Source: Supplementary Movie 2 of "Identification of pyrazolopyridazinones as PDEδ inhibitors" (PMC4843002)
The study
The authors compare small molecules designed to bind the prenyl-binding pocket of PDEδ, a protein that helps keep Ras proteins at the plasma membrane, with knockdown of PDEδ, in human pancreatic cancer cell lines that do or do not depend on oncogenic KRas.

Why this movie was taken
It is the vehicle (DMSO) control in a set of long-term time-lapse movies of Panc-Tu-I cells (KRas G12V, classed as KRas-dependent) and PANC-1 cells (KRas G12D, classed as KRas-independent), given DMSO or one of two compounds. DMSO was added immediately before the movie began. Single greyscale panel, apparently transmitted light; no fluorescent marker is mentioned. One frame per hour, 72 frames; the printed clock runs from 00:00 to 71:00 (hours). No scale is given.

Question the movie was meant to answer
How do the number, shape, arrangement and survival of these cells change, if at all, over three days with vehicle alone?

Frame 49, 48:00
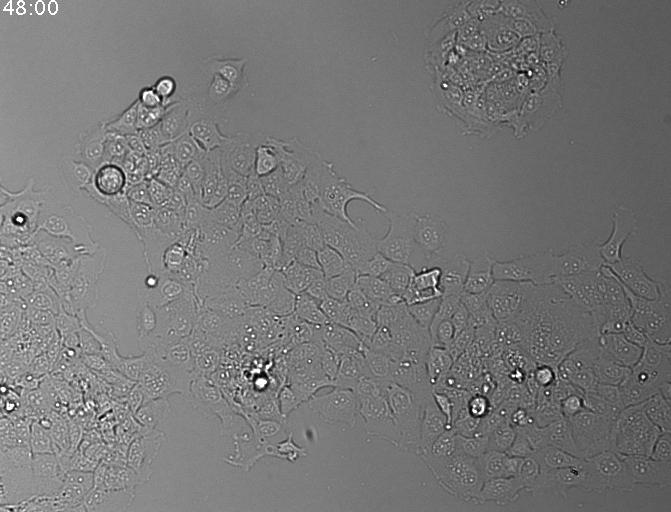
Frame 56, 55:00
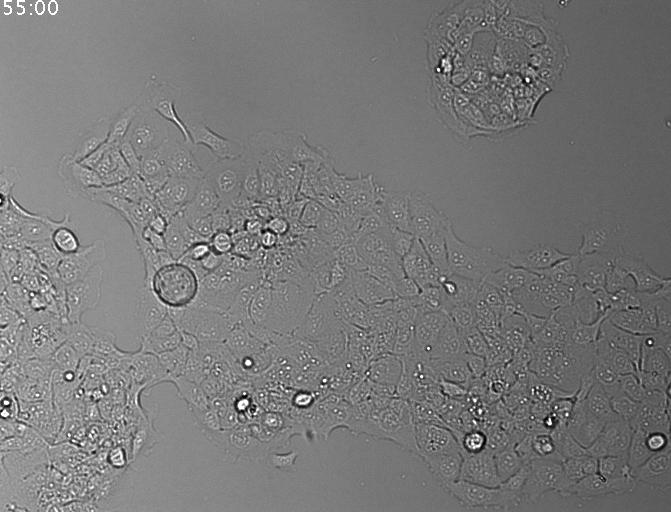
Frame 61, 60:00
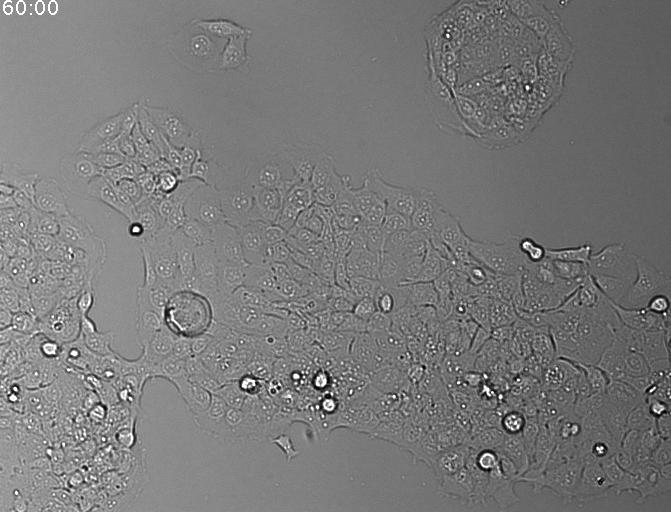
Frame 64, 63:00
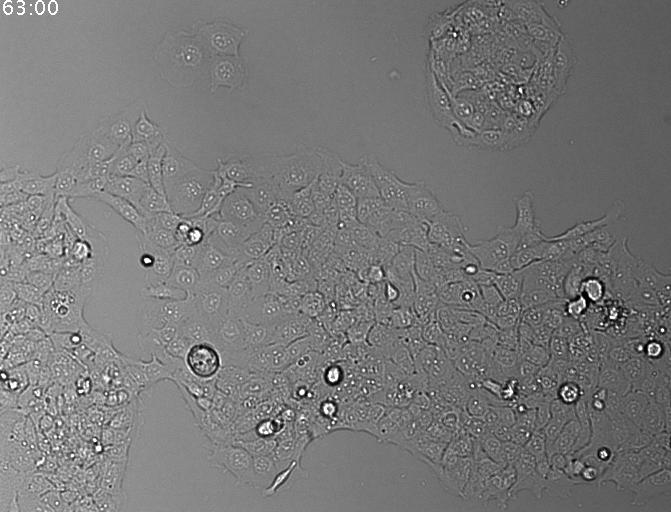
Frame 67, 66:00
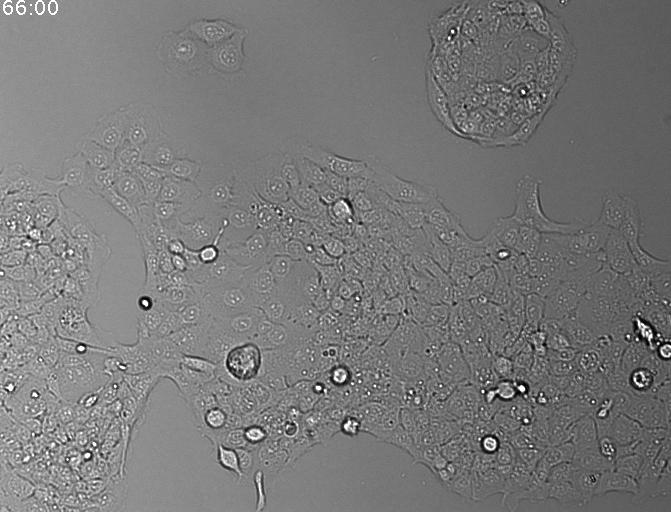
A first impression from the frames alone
A giant non-spreading sphere slowly fills and abruptly empties three times. Seen: a broad marginal cell bulges at 40:00, clear chambers are present by 42:00 and one large sphere by 44:00. It shrinks by 48:00, swells smoothly to about 60:00, shrinks between 62:00 and 63:00, crumples at 68:00, and is smooth again at 71:00. Internal rings or partitions show at 44:00-46:00 and 56:00-62:00, before the first two collapses, while the body looks more uniform at 52:00-54:00. Inference: a resealing fluid-filled compartment (one vacuolated cell or a micro-cyst) whose inner compartments reorganise before rupture. Known: epithelial cysts can inflate, rupture and reseal. An apparently spontaneous cycle in a flat tumour culture is unexpected, and the background does not explain it.

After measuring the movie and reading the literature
Tumour-cell sphere swells and collapses three times
In an untreated-control culture of pancreatic cancer cells, one large round body lying on or beside the flat cell sheet swelled over hours and lost more than half its estimated volume within about an hour, three times in 28 hours (the first time with some doubt that it is the same body), much as a leaking and resealing water balloon would.

Mechanism first: no dye, stack or fast imaging exists, so rupture, resealing and fluid content are untested. What is seen is one body, in one movie, changing size.

Cells of this pancreatic cancer line grow as flat islands that fuse into a sheet. In the vehicle control, one large round body behaves like a leaking water balloon. Outlines traced in every frame show it growing from 39 to 44 px across between 43:00 and 46:00, falling to 29 px by 47:00, growing to 48 px at 60:00, falling to 32 px between 62:00 and 63:00, growing to 35 px, crumpling to 25 px by 69:00, and rounding up to 32 px by 71:00. Treated as a sphere, it loses 57-71% of its volume in about an hour in 3 of 3 drops. Identity is secure across two drops and probable across the first. The first reader's core observation is right.

It is not a focus effect: neighbours keep their sharpness. In the long second swell the rim pales as the body grows and darkens after collapse, which fits dilution and water loss; after the third collapse it does not darken, which speaks against a simple version of that. An isolated giant cell in Movie 3, measured alike, stays within 29-32 px for 15 hours; on crowded bodies the method is noisy.

A bulge, vacuoles and a foam of chambers precede the sphere, but foam and sphere are about 43 px apart in consecutive frames. Internal lines or rings are present before all three drops but also long before them, so they do not predict collapse.

The best account, about 65%, is a closed fluid-filled body, a tiny cyst or one vacuolated cell, that fills, fails and seals. A dying cell is the main rival; balloons in Movie 4 look static, by eye only. Mitosis is unlikely: a giant mitosis in Movie 1 divides within an hour, and Movie 3's long-rounded cell keeps its size.

The cycle was found in 0 of 5 other movies, a weak negative: tracking was poor in the two of this line, both drug-treated. The paper uses the movies only to contrast death and survival; Figure 3 plots population growth; the supplement text has no match.

The behaviour has a precedent: pancreas-derived organoids inflate, collapse and re-inflate, small ones most often (PMC7903752). Detached secretory cells can build a giant vacuole when actin is disrupted (PMC11542918). What remains new is one small example in flat, drug-free culture.

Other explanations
1. Dying or dead swollen cell (oncosis, then a leaky ghost), about 17%. For: non-spreading, granular, crumpled at 68:00, rim weaker afterwards; Movie 4 shows balloons on dying cells. Against: those balloons look static by eye (their contour was too noisy to prove it); repeated return to a smooth round rim suggests a working barrier. Untested: no viability dye.
2. Cell-in-cell (entosis) with an expanding vacuole, about 8%. For: a round inner body at f44, rings at f59 and f62. Against: inner bodies do not persist; no engulfment seen. It could coexist with the best explanation.
3. Giant polyploid cell in long mitosis, about 5%. For: a neighbour at f47 looks mitotic; Movie 1 f36 has a giant round mitosis and Movie 3 a cell round for about 17 h. Against: the lines run nearly edge to edge, and at f45 the outline is notched where the line meets it; mitosis does not explain repeated 2-4-fold volume loss and regain.
4. Different objects mistaken for one, about 3% for the whole series, 10-15% for the first drop alone (two small rounded cells adjacent at f47). Against: no other body this large was found in the sampled frames (detector sensitivity 5 of 10) or seen by eye nearby.
5. Focus or height change, under 2%. Against: neighbours keep sharpness; the outline stays crisp at all sizes.

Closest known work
Nearest: PMC7903752 (opened). Pancreas-derived organoids in gel inflate, suddenly collapse to about initial size and expand again; small ones do so most; explained by osmotic influx and rupture of the shell. Same: sawtooth, pancreatic epithelium, small size. Differs: gel-embedded multicellular organoids with a resolved monolayer, against one loose body of one-to-few-cell content in flat tumour culture. What is left as new is only that setting and scale, in 1 object.
PMC11542918 (opened): detached secretory epithelial cells, PANC-1 included, form many vacuoles that fuse into one giant vacuole after actin disruption; reversible. Same: many chambers, then one large sphere. Differs: needed latrunculin, DMSO control did not form them; no swell-burst cycle in the passages read.
PMC11269295 (opened): lumens opening in pancreatic cancer organoids; no such cycle in the passages read.
Search openings only: PMC8664257 (Hydra inflation-deflation cycles); PMC4197780 (swell-burst cycles of lipid vesicles); PMC8261248 (cell volume and methuosis); PMC7452867 (entosis in pancreatic cancer).

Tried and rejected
Circle fit with dark-ring scoring: good for f48-62, failed for f46-47 and much of f64-72; replaced by contour tracing. Fixed-speck drift test failed. Ring tracking across movies: this sphere gives the top hits in the main movie, but many false tracks in Movies 4 and 6, and the tracker did not follow the sphere through its full life as one track, so absence elsewhere is weak evidence. Movie 6 top-edge body: cut by the frame, looks like a rounding cluster. Movie 5 round body: 32-38 px with gaps, no abrupt drop. Movie 2 top-right colony: a flat ring of cells with a clear centre. Entosis, mitosis, death, mistaken identity and focus weighed as rivals.

